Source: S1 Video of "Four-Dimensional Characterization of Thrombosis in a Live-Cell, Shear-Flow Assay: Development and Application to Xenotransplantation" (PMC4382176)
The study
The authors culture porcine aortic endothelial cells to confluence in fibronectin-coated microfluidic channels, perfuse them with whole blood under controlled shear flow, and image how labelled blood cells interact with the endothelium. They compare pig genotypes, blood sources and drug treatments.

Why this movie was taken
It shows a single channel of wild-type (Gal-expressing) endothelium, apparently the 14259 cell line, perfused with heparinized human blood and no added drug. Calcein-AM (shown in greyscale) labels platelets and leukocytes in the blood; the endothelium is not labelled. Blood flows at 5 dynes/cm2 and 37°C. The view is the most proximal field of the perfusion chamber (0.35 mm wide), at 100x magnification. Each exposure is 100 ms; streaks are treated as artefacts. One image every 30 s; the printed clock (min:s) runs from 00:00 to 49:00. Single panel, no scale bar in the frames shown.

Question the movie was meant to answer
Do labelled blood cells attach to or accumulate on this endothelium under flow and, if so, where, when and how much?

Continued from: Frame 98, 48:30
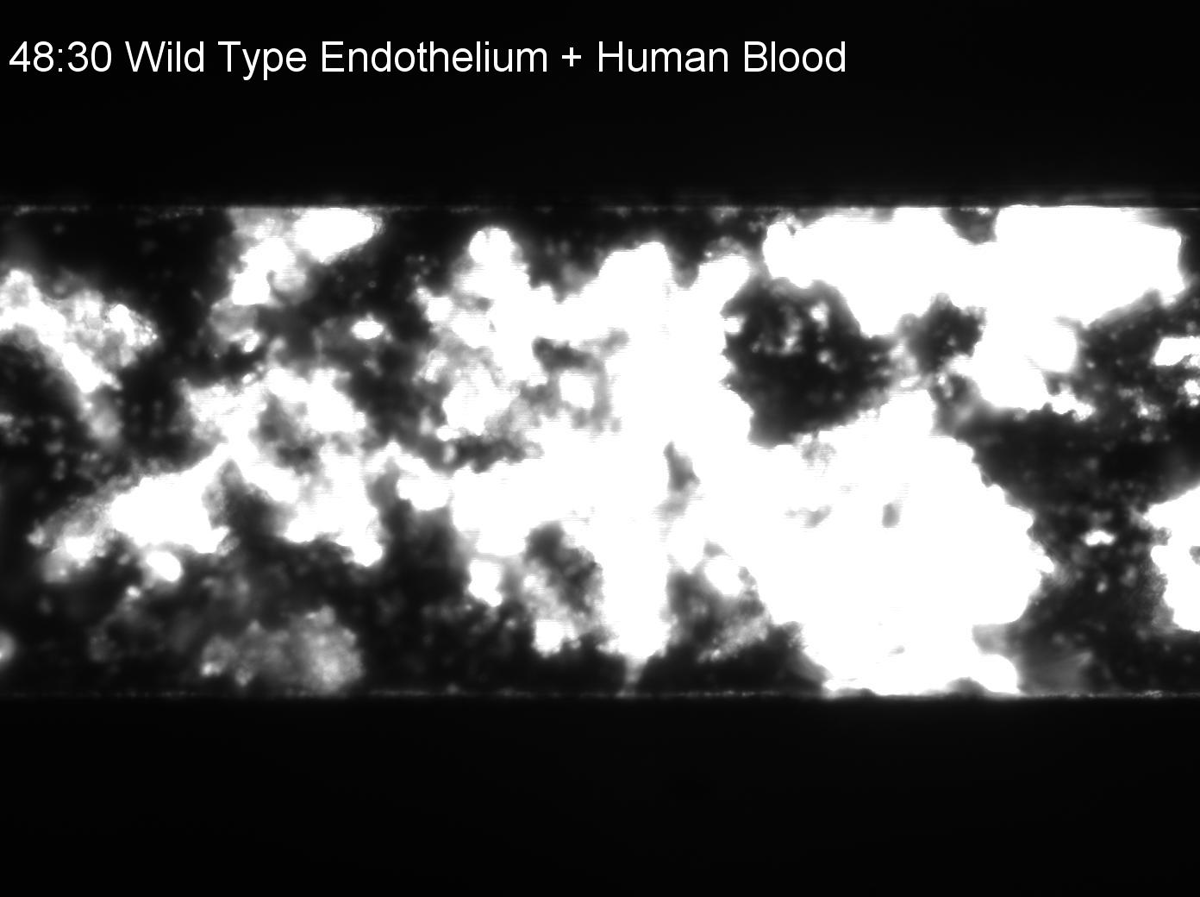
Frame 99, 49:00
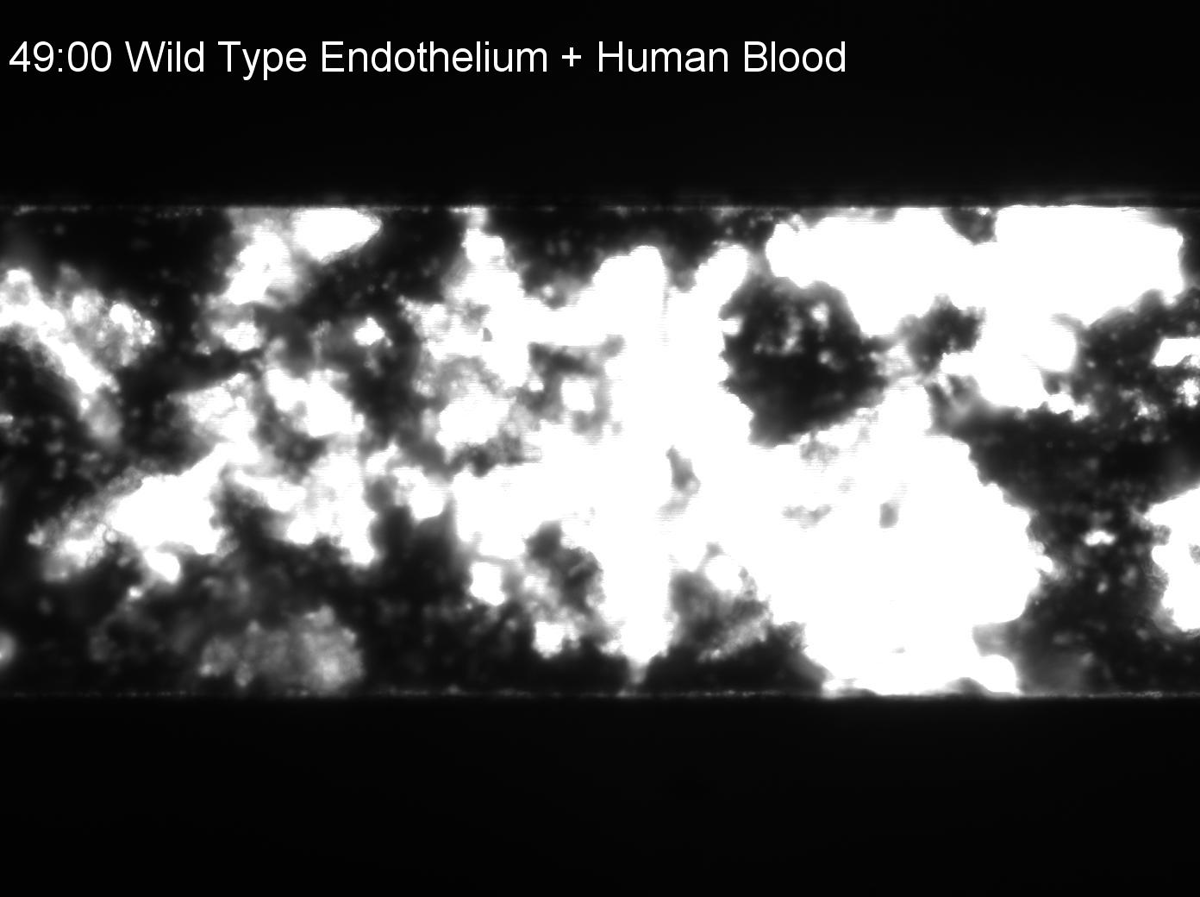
The platelet thrombi mostly hold in this last interval: the compact body, the hole beside it and the nearly separated opposite-wall deposit keep their outlines, so tearing there has paused and what remains is firmly enough held to resist the flow. Remodelling continues around mid-view. The tip of the thrombus arm narrows and now reaches the side wall across a gap of roughly 10 to 15 µm, probably by capturing a small aggregate or by shifting existing material; whether this anchors it is unknown. The thinner network loosens further, its lobes dimming and separating at weak junctions, again consistent with contraction, erosion or calcein loss.

Over 49 minutes, platelets adhered in patches, consolidated, then built and captured large, unstable thrombi despite heparin. Gal-directed antibody, complement and porcine von Willebrand factor are plausible drivers, but this single channel cannot separate them or distinguish endothelial activation from denudation.

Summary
Platelets in heparinized human blood first stick to selected parts of the surface, then to one another. At 00:00 calcein-loaded, platelet-sized puncta already lie in bands and patches, probably held through GPIb on von Willebrand factor and integrins on exposed matrix. They fill these patches by about 04:00, and a sparse lane is seeded abruptly at 07:30–08:00 and thickens until 14:00, while much of the surface stays bare. A few larger bodies, probably leukocytes or small aggregates, roll slowly downstream over bare surface. From 14:00 to 20:00 small footholds grow, the carpet coarsens and the central patch splits. At 20:30 a clump roughly 100 µm long appears within one interval, suggesting capture of an embolus; local foci also enlarge, and by 30:00 thrombi stand at many sites. Adhesion to bound platelets then appears to dominate, probably through αIIbβ3, ADP and thromboxane. Thrombi link by 36:30, then break, rejoin and, from about 45:00, tear from an upstream piece and move downstream, opening a hole from 46:30. Contraction and flow probably both contribute. At 49:00 large masses remain, while the thinner downstream network is loosening.

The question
The movie answers this partly. Labelled cells clearly attach and accumulate under flow: as patches and along a side wall at 00:00, as a dense, still selective carpet at 14:00, as scattered large thrombi at 30:00, and as connected masses over much of the channel at 49:00, heaviest in the upstream half. Bright deposits cover about 3% of the channel at 20:00, 24% at 25:30, 55% at 36:30 and 69% at 49:00, so accumulation is slow, then rapid, then slower and unstable. These amounts are approximate: saturation hides thrombus height and mass, and glare or calcein loss could mimic growth or erosion. In the study's single GalTKO channel the same brightness cut-off gives about 10% at 49:00, so Gal probably contributes. One channel each, with no display calibration, cannot prove this. The unlabelled endothelium leaves open whether platelets bound endothelial cells or denuded matrix, and calcein does not separate leukocytes from platelets.

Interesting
1. Early platelets respect sharp patch borders, yet dozens land along one lane within a minute (07:00–08:00). The pattern is clear; the cause is uncertain. It could reflect endothelial gaps, retraction or local activation. Label endothelial membranes, VE-cadherin, von Willebrand factor and bound IgG or C3 during perfusion, and block von Willebrand factor, which abolished human platelet adhesion to porcine endothelium in other work (PMC13132372).

2. Growth switches abruptly around 20:00–25:30, with large masses appearing between exposures. I am fairly confident some were captured, but their source is unknown. Image the inlet and tubing at higher frame rates, and add a second platelet label midway to separate local recruitment from preformed emboli. P2Y12 or αIIbβ3 inhibition would test amplification.

3. Carpets coarsen and thin, and late masses part from an upstream piece and move downstream, exposing sparsely covered surface (45:00–49:00). I am confident of the remodelling, less so of platelet contraction as its cause. Blebbistatin, flow changes, and fibrin and endothelial labels with confocal stacks would help separate contraction, drag by flow and endothelial detachment.

